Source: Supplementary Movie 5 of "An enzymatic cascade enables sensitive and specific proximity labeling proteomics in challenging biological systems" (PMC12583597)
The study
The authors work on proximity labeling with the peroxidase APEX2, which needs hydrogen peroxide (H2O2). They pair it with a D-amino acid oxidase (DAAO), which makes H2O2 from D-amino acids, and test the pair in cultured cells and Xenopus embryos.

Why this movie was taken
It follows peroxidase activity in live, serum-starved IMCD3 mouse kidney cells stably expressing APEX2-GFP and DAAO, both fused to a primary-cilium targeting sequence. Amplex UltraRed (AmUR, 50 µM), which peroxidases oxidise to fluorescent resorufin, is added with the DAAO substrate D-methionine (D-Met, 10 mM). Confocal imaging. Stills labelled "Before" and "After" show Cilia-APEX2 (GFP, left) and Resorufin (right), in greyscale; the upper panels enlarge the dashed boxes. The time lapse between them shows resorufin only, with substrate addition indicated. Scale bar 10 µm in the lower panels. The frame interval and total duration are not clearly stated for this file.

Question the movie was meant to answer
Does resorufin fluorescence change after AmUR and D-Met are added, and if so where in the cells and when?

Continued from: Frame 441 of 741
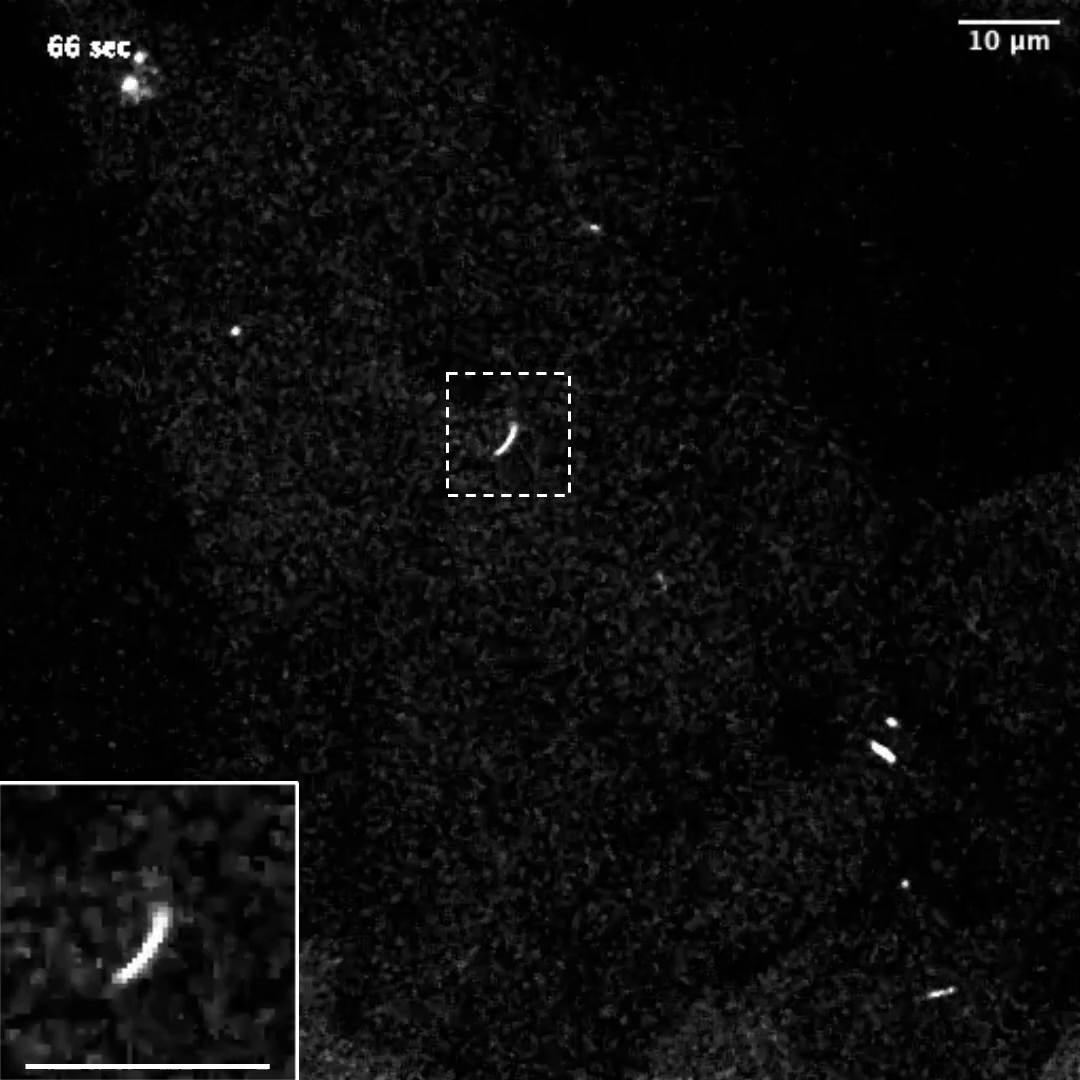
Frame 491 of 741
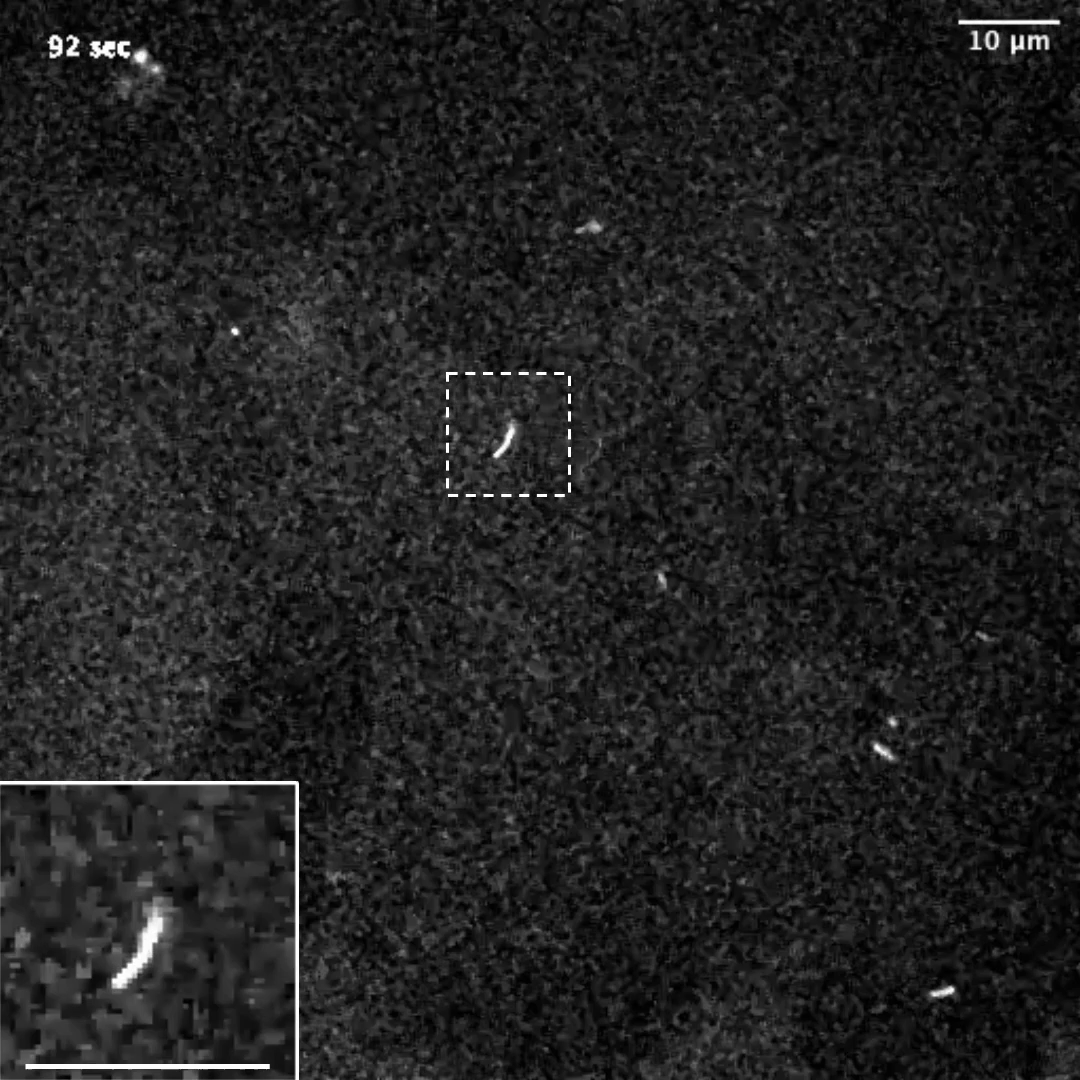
The ciliary relay is still supplying product, but resorufin now also fills the medium. The boxed cilium stays a sharp, bright rod near the display's ceiling, so production or retention there still outpaces escape, although its contrast falls as the surroundings brighten.

The cell-free areas beside the cells, dark until about 60 s, fade in gradually. The one on one side matches the cells by about 82–84 s and is clearly brighter by 92 s, while the one on the other side still lags slightly. Resorufin leaking from these cells could start this rise, but a passive leak alone should not lift the medium above the cells that feed it. Probably some dye forms or arrives outside, through AmUR oxidised in the medium, perhaps by leaked H2O2, through product from cells out of view, or through mixing of the added solution. Cells may also look dimmer because their contents exclude the dye.

A small spot without an APEX2-GFP counterpart disappears, while a dim APEX2-positive rod becomes visible elsewhere. These opposite changes probably reflect movement or a slight focus shift rather than enzymes switching off.

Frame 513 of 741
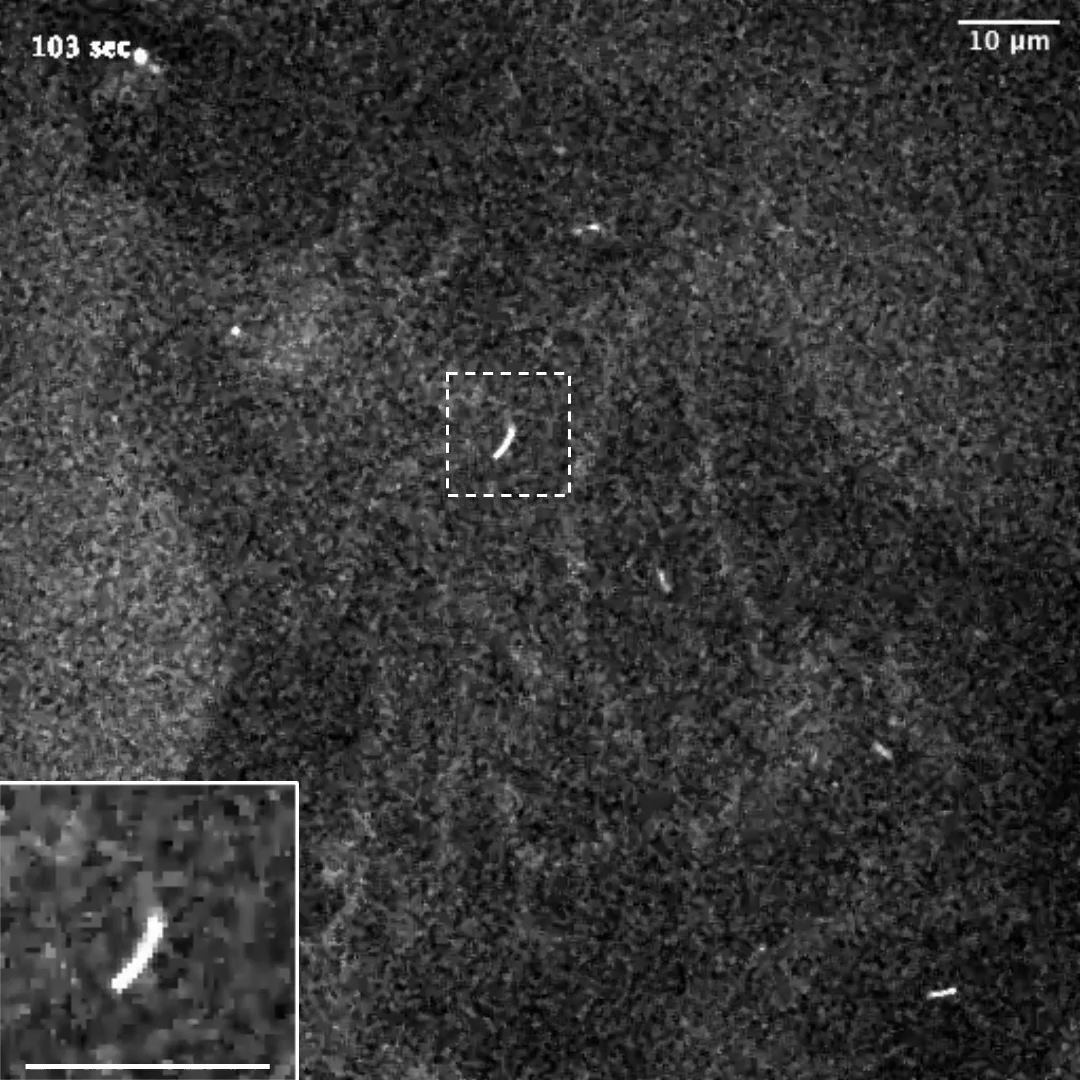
The ciliary relay still holds bright product in the boxed cilium, but the fastest visible gain is now in the medium. The cell-free area already brighter at 92 s keeps brightening until 103 s and clearly outshines the cells across a sharp, curved border; the one on the other side draws level with the cells at about 99–101 s. The border follows the cell edge seen when the cells were the brighter side, so the contrast between cell and medium has reversed. Resorufin would not stay so sharply divided in open fluid, so the plasma membrane probably slows its exchange, or cell contents leave less room for it. The source outside remains uncertain: product from many cells, or AmUR oxidised in the medium.

From about 99 s, fine streaks emerge among the cells. Those beside an elongated cell run along gaps that were dark before, as expected if dye-bearing medium now fills the spaces between cells.

The rod and dot without APEX2-GFP dim, the dot nearly vanishing, while the boxed cilium holds. As they are not confirmed cilia, their loss says little about the relay; tilt or focus could explain it.

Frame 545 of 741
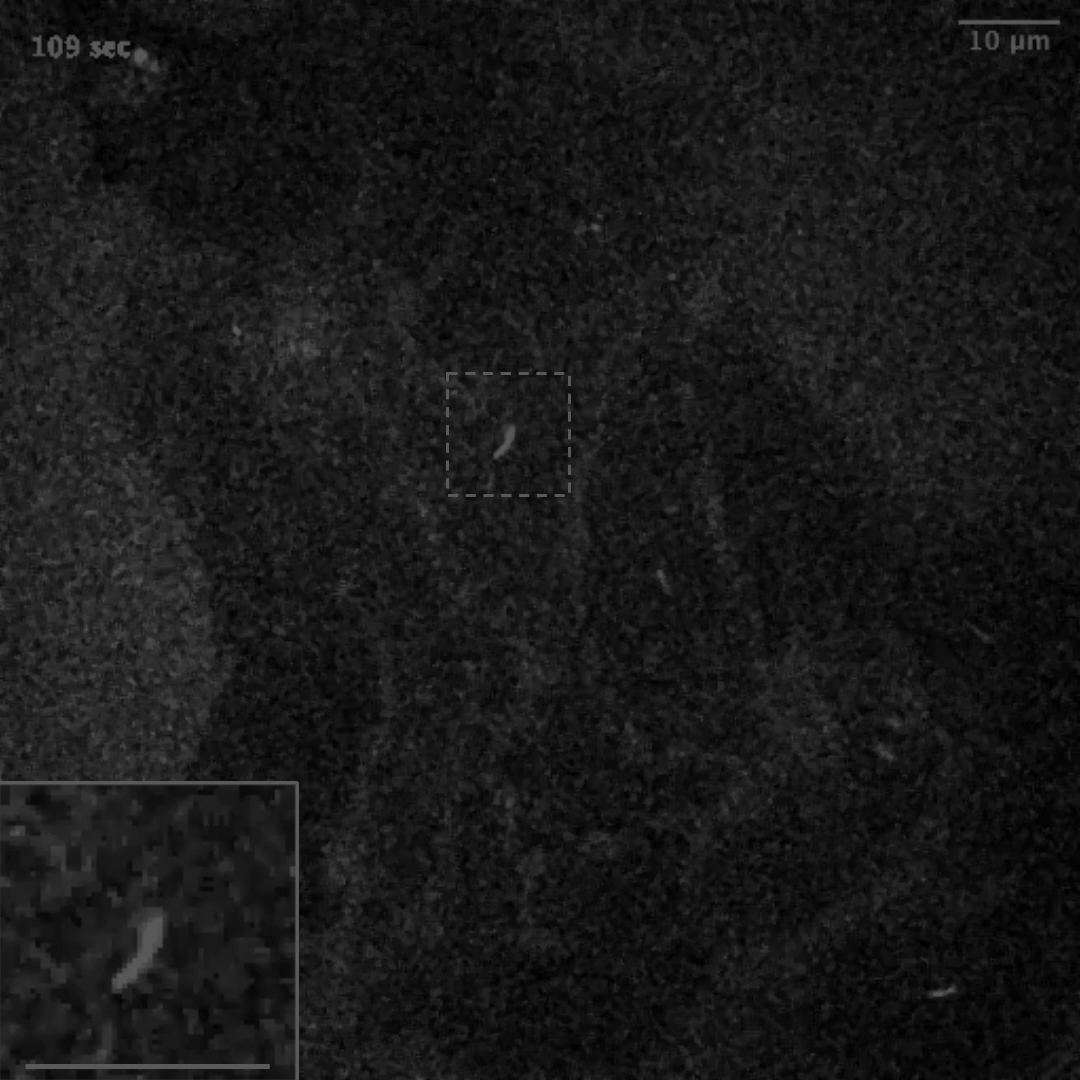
The relay's product is still visible in the boxed cilium, near the display's ceiling, while resorufin keeps building up around it. Between 103 and 109 s the cell-free area beyond the curved border brightens further and the border stays sharp, so a barrier still separates medium from cells. The streaks sharpen into long, thin lines running tens of micrometres among the cells, as expected if resorufin in the medium now outlines the gaps between them. The compact spot loses contrast mainly because its surroundings brighten, and it looks slightly elongated, as an end-on cilium might if it tilted. A dim APEX2-positive rod that had faded becomes visible again, probably through movement or focus.

The clock then stops at 109 s and the whole picture fades, labels included, so the later dimming is not product loss or enzyme shutdown.

Resorufin is a stable product that can travel, so its spread need not mean that APEX2 labelling spreads equally. APEX2's phenoxyl radicals are short-lived and usually presumed to label within tens of nanometres, although in fly epithelium peroxidase-made radicals reached much farther under standard conditions [PMC13327535].

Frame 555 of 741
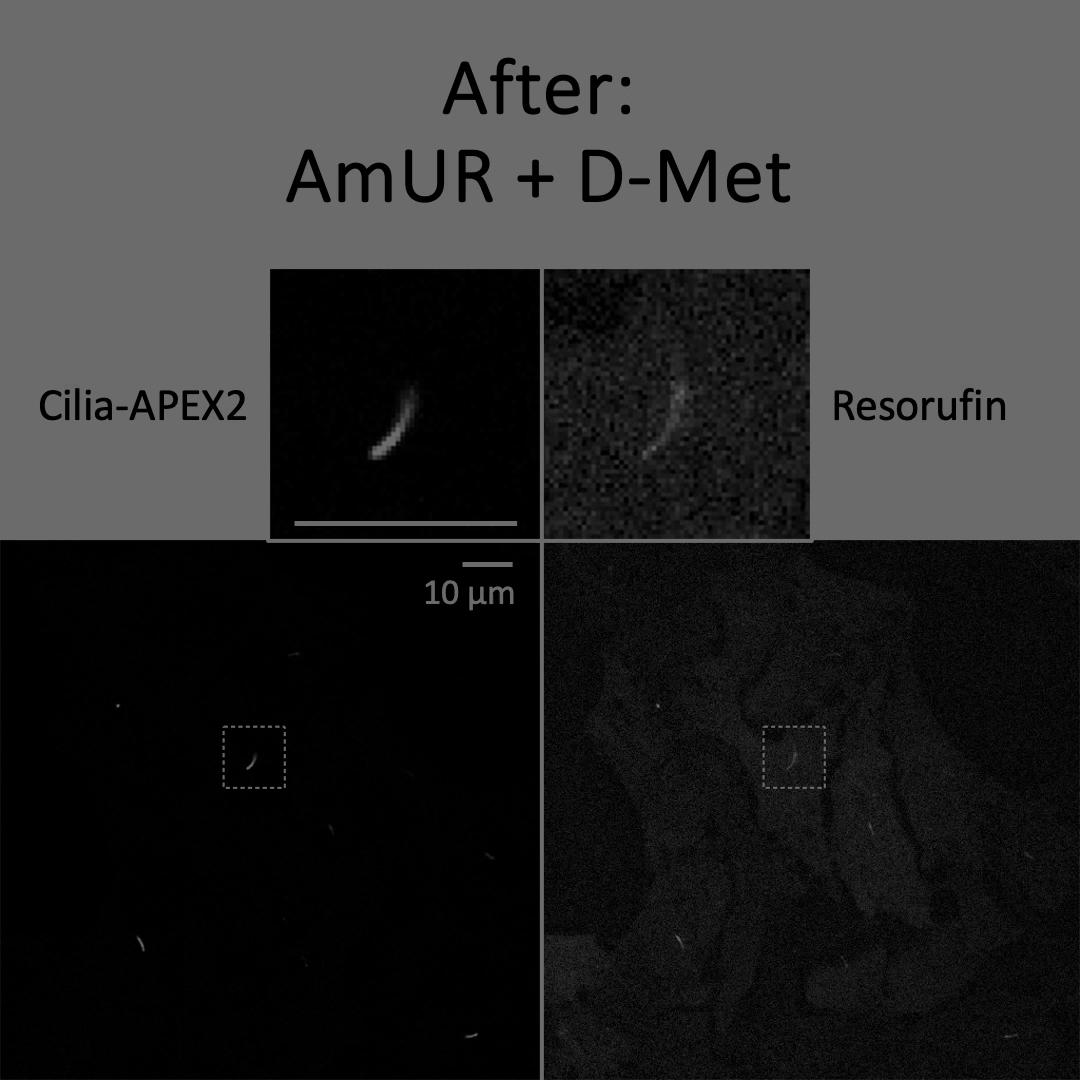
The relay's product now marks every APEX2-positive cilium in view. In this "After" still, APEX2-GFP stays in discrete rods and a spot, without obvious release into cell bodies, while resorufin marks the same sites and also fills the cells diffusely. The cilia richest in APEX2-GFP still tend to hold the most product, but some with faint GFP have clear product too, and in the boxed cilium resorufin does not follow GFP's bias toward one end. After its early start at the APEX2-rich end, product has probably evened out by diffusion, though focus or DAAO supply could contribute.

Cell bodies stand out against darker gaps and cell-free surroundings, so the contrast of 109 s has reversed again: the gaps that shone as streaks are now dark. Resorufin may have dispersed from the medium, or been bleached there, while cells retained or kept making it, but the still has no clock and may differ in focus and display scaling. Its overall brightening is only a fade-in.

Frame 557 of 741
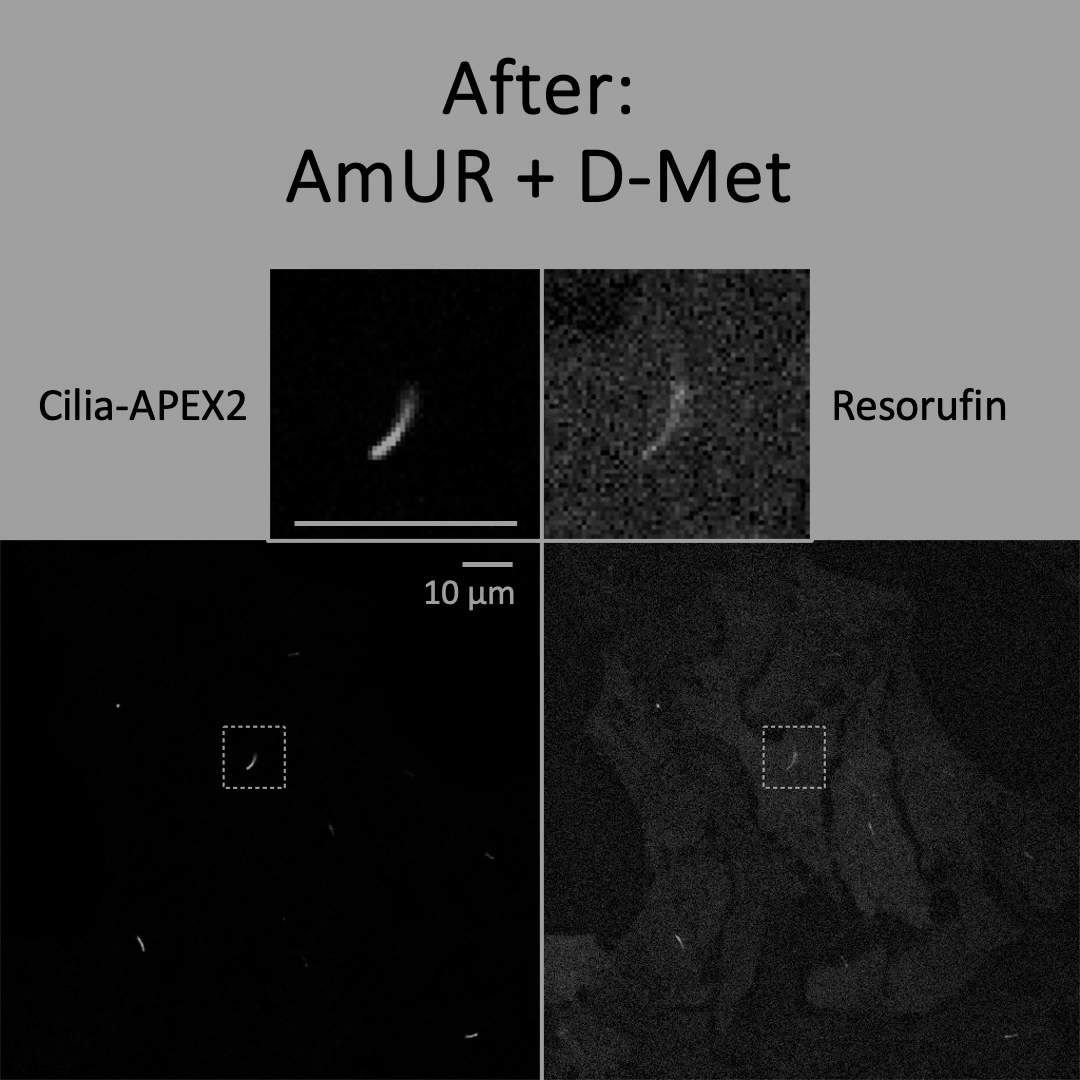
The ciliary relay did not change over this interval: APEX2-GFP stays in the same rods and spot, and resorufin marks the same cilia and cell bodies. Both look brighter only because the "After" still is fading in, labels included.

The clearer still adds two points. Resorufin in the boxed cilium now stands only modestly above the surrounding cell, whereas it was a sharp, bright rod in the time lapse. APEX2-GFP is still there, so enzyme loss is unlikely. Product may have evened out between cilium and cell as production slowed, perhaps from substrate depletion or peroxide damage to APEX2's heme, which is known for peroxidases. Different display scaling or focus could also explain it.

The diffuse resorufin also differs between neighbouring cells, with one elongated cell near the boxed cilium brighter than those beside it. That fits each cell holding its own product, although cell thickness could contribute.

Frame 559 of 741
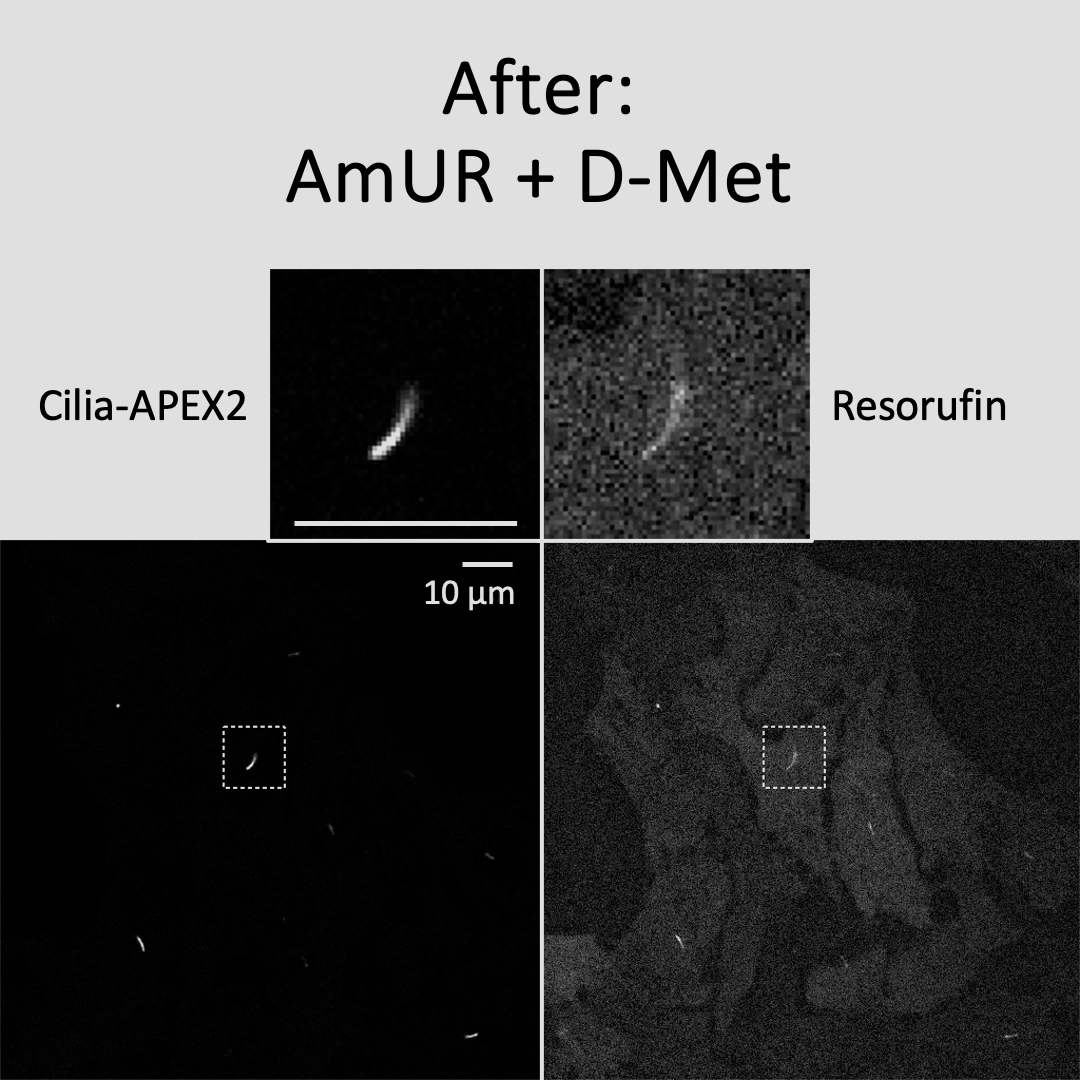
The ciliary relay did not change over this interval. APEX2-GFP and resorufin keep the same distribution, and both look brighter only because the "After" still is completing its fade-in, labels included.

The clearer view helps with where the cell-body resorufin comes from. The brightest elongated cell carries a cilium with modest APEX2-GFP but clear product, as expected if each cell fills from its own cilium. Yet a comparably bright cell at the edge of the field shows no obvious cilium. Its cilium may lie out of focus or out of view, or the cell may have taken up product from the medium or oxidised AmUR elsewhere, so cell brightness is a poor guide to ciliary output.

The cell haze shows no consistent dark nuclei, which fits a small product able to pass nuclear pores. The rounded dark patch near the tip of the brightest cell is probably a medium-filled gap rather than a vacuole: like the cell-free areas, it was dark early in the time lapse, outshone the cells by 109 s, and is dark again here.

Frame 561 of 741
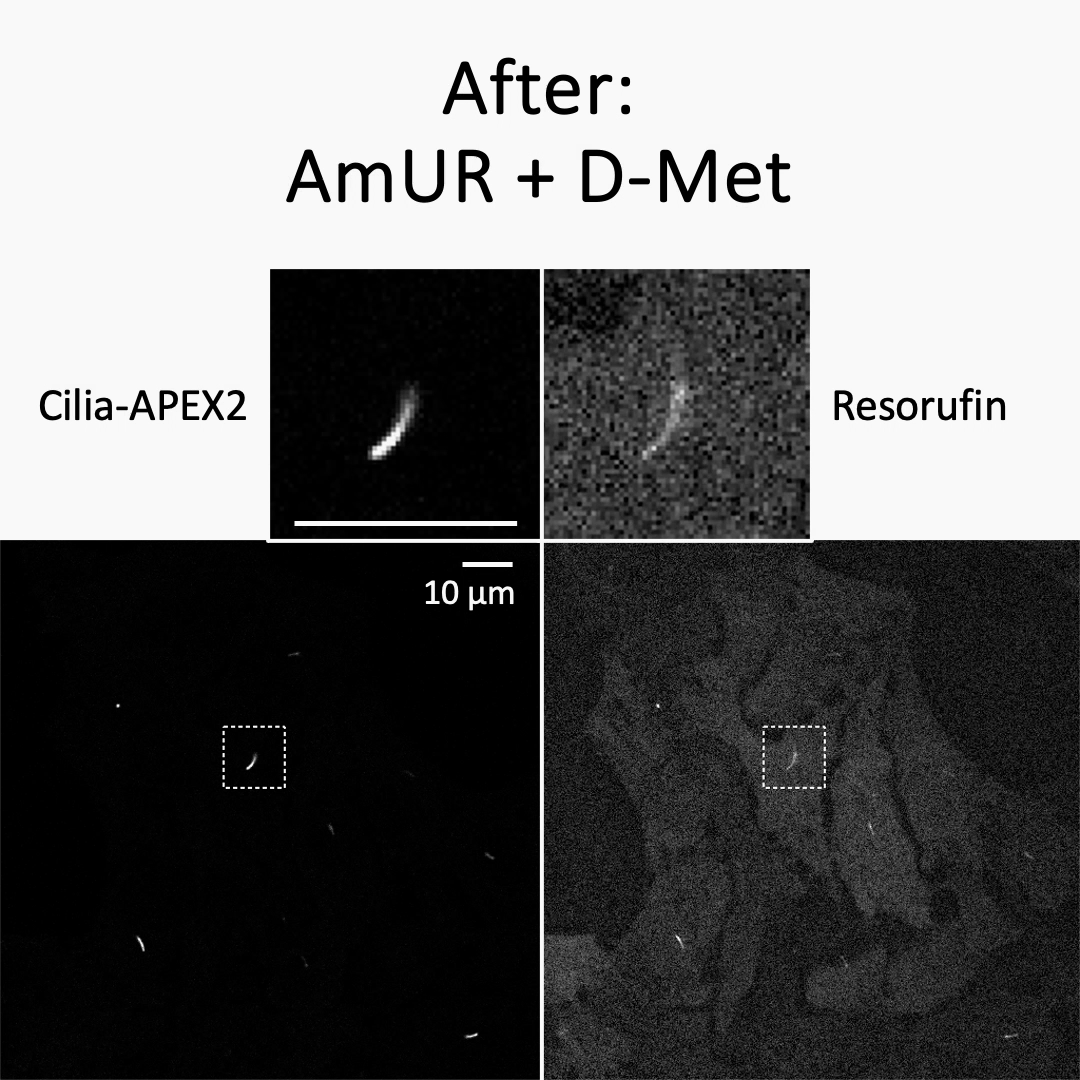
The ciliary relay did not change over this interval. APEX2-GFP and resorufin keep the same distribution, and the last small gain in brightness is the "After" still finishing its fade-in, labels included.

At full brightness, product broadly follows enzyme: cilia with more APEX2-GFP tend to hold more resorufin above the haze of their own cell, though less than in proportion. One APEX2-rich cilium near the edge of the field looks faint partly because the cell area around it is dim. Above that haze it holds about as much product as the cilium in the brightest elongated cell, which has about a third of its APEX2-GFP. The smaller spread in product than in enzyme would fit DAAO or H2O2 limiting the APEX2-rich cilia, or product escaping faster where it is more concentrated; focus could contribute too. A single endpoint records product left after production and escape, so it cannot measure how active APEX2 is in each cilium.

